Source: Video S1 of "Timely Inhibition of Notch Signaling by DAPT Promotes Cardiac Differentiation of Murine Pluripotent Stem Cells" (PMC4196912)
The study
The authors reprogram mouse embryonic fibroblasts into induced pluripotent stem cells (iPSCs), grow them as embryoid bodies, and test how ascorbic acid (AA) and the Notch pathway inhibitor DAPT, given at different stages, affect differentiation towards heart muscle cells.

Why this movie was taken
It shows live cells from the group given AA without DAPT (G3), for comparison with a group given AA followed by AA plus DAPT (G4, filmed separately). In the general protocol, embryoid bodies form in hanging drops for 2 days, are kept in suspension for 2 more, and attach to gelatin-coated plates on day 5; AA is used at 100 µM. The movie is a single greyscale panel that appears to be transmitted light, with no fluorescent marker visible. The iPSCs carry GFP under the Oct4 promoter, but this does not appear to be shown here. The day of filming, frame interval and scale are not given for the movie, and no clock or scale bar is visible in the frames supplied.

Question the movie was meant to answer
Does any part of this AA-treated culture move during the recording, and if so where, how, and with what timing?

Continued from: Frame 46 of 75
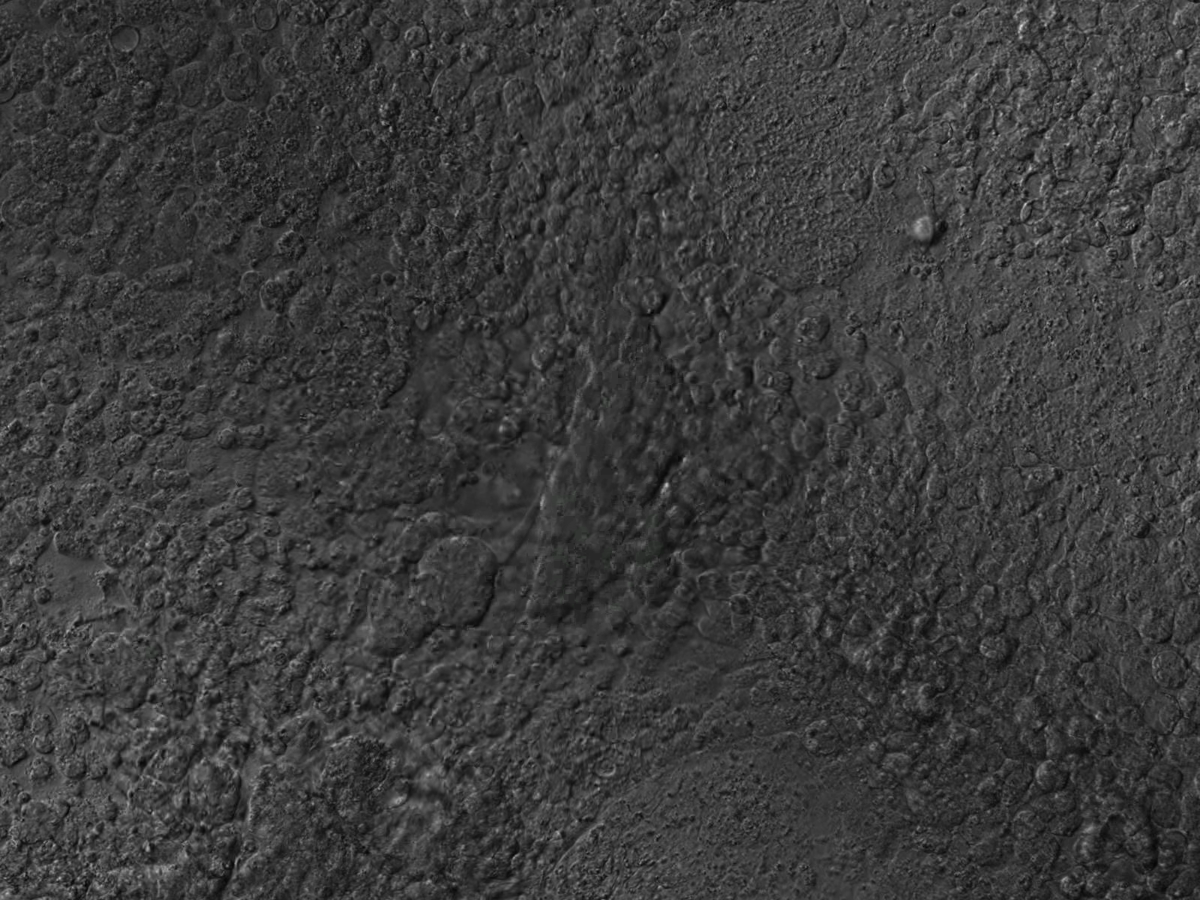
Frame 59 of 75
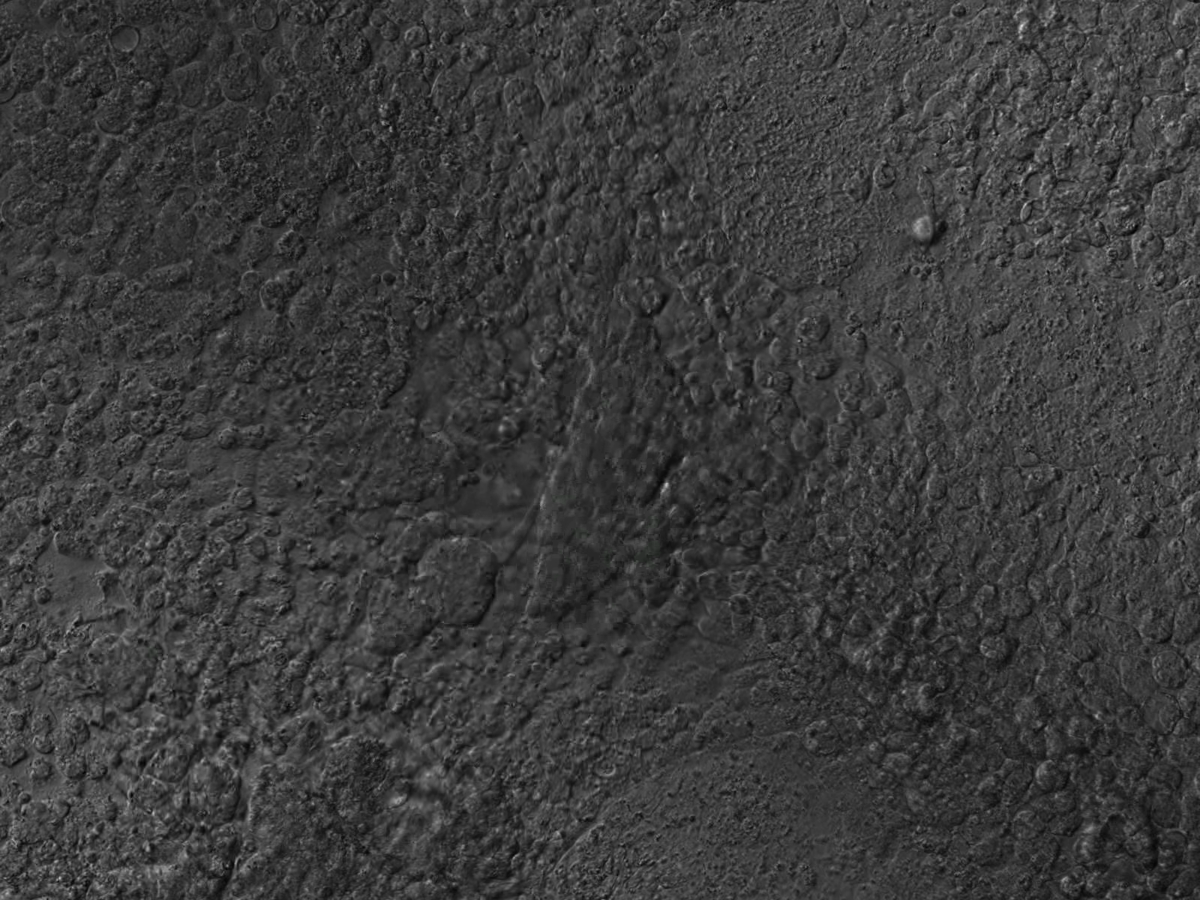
The wedge is half-way through relaxing from a beat, having contracted three more times in this stretch. It shortens near frames 49–50, 53–54 and 58, four to four and a half frames apart, with the same excursion and the same full recovery. A steady interval and undiminished shortening suggest a regular trigger, probably cells with pacemaker activity within or connected to the wedge. They give no sign that the tissue is tiring, as might happen if calcium reuptake or ATP supply were failing.

The rounded cluster and its flat neighbours contract near frames 49, 53–54 and 59, and the distant mound near frames 48–49 and 58–59. All three patches therefore move close together here. This is probably a chance overlap of different rhythms, since they were clearly out of step earlier, though weak coupling could sometimes pull them together.

The wedge's tip is drawn in and released with each beat, while cells beyond these three patches remain still. If beats are fast compared with the frame interval, the true period could be shorter than it appears. Cardiomyocyte-like beating remains the best explanation, without proving cell identity.

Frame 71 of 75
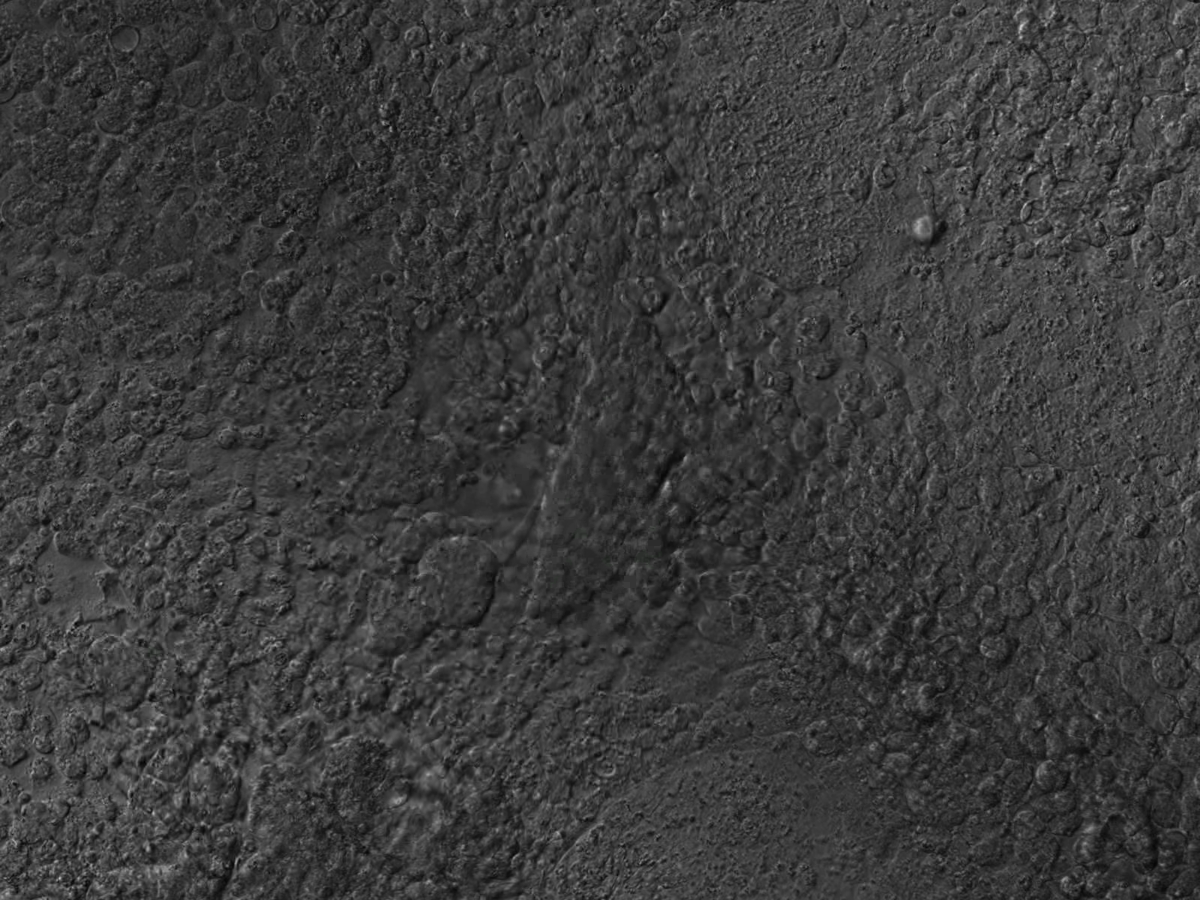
The wedge is just beginning another beat, and the order of movement shows where it starts. The body and the cells along its far flank have begun to shift while the neck has not yet moved. The two beats since the previous note, near frames 63 and 67–68, show the same order, with the neck following the body by about half a frame. Excitation or shortening therefore probably starts on the body side and travels to the neck. In chains of heart cells, conduction between directly joined cardiomyocytes is very fast and one intervening fibroblast slows it about tenfold (PMC3123623), so non-muscle cells in the path could lengthen such a delay. A stiffer, passively stretched neck would also lag.

The interval has lengthened slightly, to about four and a half frames, while the excursion is undiminished.

The rounded cluster and its flat neighbours contract near frames 65–66 and 69–70, both while the wedge is at or near rest, and the distant mound contracts in this frame. This AA-treated culture therefore contains at least three separately paced patches, best explained by spontaneous cardiomyocyte beating. Calcium imaging or sarcomere staining would be needed to confirm it, and a comparison with other groups to judge any effect of AA.

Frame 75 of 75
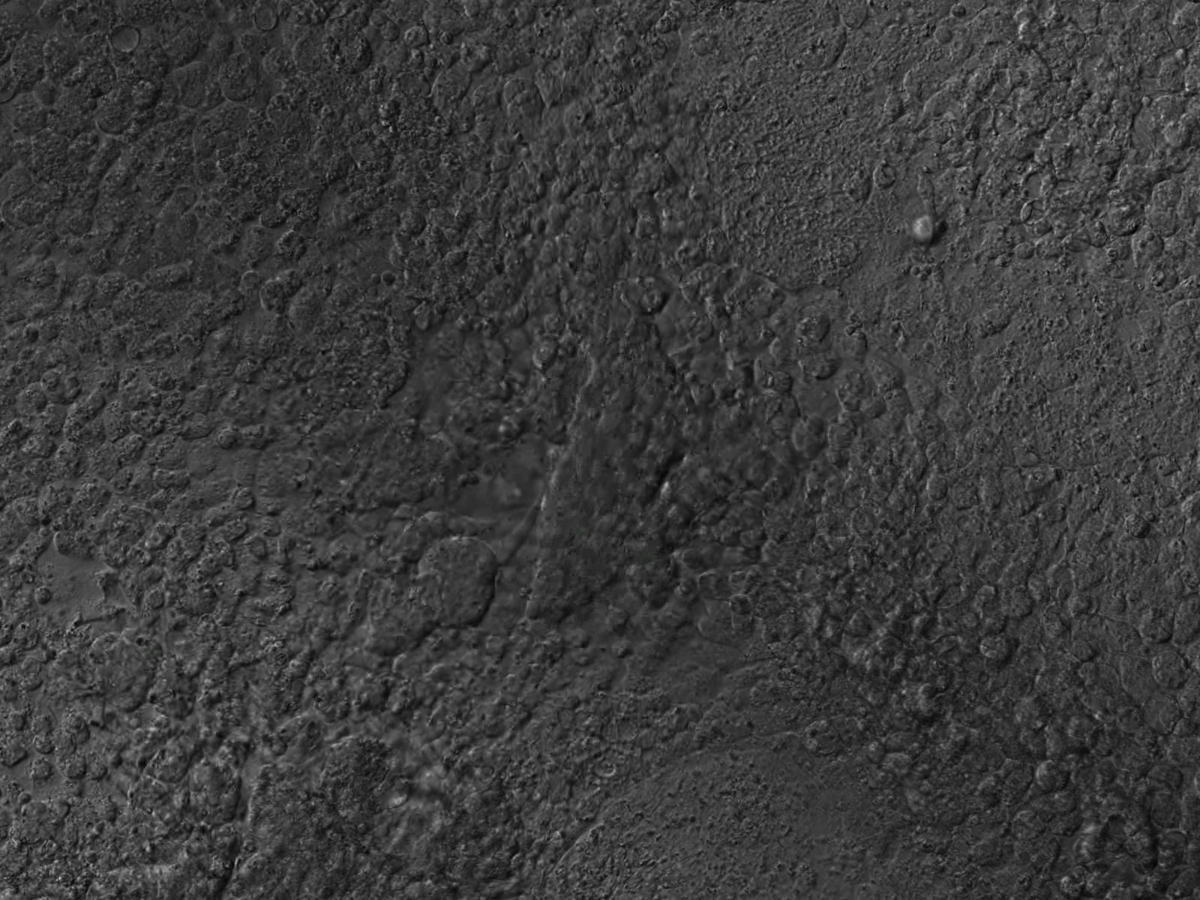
The wedge has finished its last recorded beat and ends at rest. It was fully shortened at frame 72, mostly recovered at frame 73, and lies at its resting length in frames 74 and 75. This contraction is as large as any before it, about 4% of the distance between neck and lower body, and draws the lower tip in by about three pixels before letting it go. The wedge therefore shows no fatigue and no net displacement.

The rounded cluster beside it is doing the opposite. In this frame its flat neighbours shift inwards again, starting another contraction while the wedge is relaxed, and the distant mound has already gone quiet. Tissue so close together can hold opposite phases only if its groups of cells are weakly coupled, probably because non-muscle cells or gaps lie between them.

The culture therefore contains at least three patches that shorten and recover repeatedly without spreading, probably because separate pacemaker cells trigger calcium release in each group of coupled cardiomyocytes. True rate, cell identity and any contribution of AA remain unresolved.

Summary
The culture is probably embryoid-body outgrowth, and it contains at least three active patches: the central wedge, the rounded cluster beside it with its flat neighbours, and a weaker granular mound further out. Each shortens and recovers in place, on its own rhythm, while most other cells stay still. The wedge shortens along its length by about 4%, neck and lower body moving towards each other; its lower tip is drawn in too, so that end is a compliant attachment. It skips or delays beats between frames 13 and 28, then beats steadily, and ends at rest in frames 74–75. Its excursion does not decline, and no patch spreads.

The best explanation is spontaneous beating of several poorly coupled groups of cardiomyocytes. In such cells, pacemaker depolarisation triggers calcium release, sarcomeres shorten together, and calcium reuptake lets elastic attachments restore the tissue. None of these molecular steps was seen.

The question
Yes, part of this AA-treated culture moves, by brief, reversible shortening in at least three places. The wedge is relaxing from a beat in frame 1 and then contracts near frames 4–5, 9, 13, 21, 28, 32, 36–37, 41, 45, 49, 54, 58, 63, 67–68 and 72: about 4.4 frames apart, except for two gaps of about 7.5. The cluster patch contracts about every 5.3 frames and the outer mound about every 10, with no fixed phase relation to the wedge. Real rates are unknown because the frame interval is not given, and sparse sampling could alias faster beats. The movie alone cannot prove cardiomyocyte identity or an effect of AA. In the G4 movie, one broad patch contracts as a unit about every nine frames, but one field per group and unknown frame intervals do not allow a comparison.

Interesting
1. Neighbouring patches keep different rhythms, and the cluster beats while the wedge rests. I am confident of the independence but not its cause. In heart-cell chains, cardiomyocyte networks joined by fibroblasts sometimes lose synchrony (PMC3123623). Calcium imaging across the gap, then staining for troponin T, connexin 43 and vimentin, would test whether non-muscle cells separate them.

2. The wedge has two long gaps, each a little under twice its usual interval. The cluster kept beating through them, so they are not a recording fault. Either the pacemaker paused or every second signal failed to spread; confidence in either is low. Fast voltage or calcium imaging would separate these.

3. Within the wedge, the body and its far flank lead the neck by up to about half a frame in every beat where both could be timed. I am fairly confident of the order; whether it marks travelling excitation or a passively lagging neck is open. Calcium imaging, or cutting the wedge between body and neck with a laser, would decide.

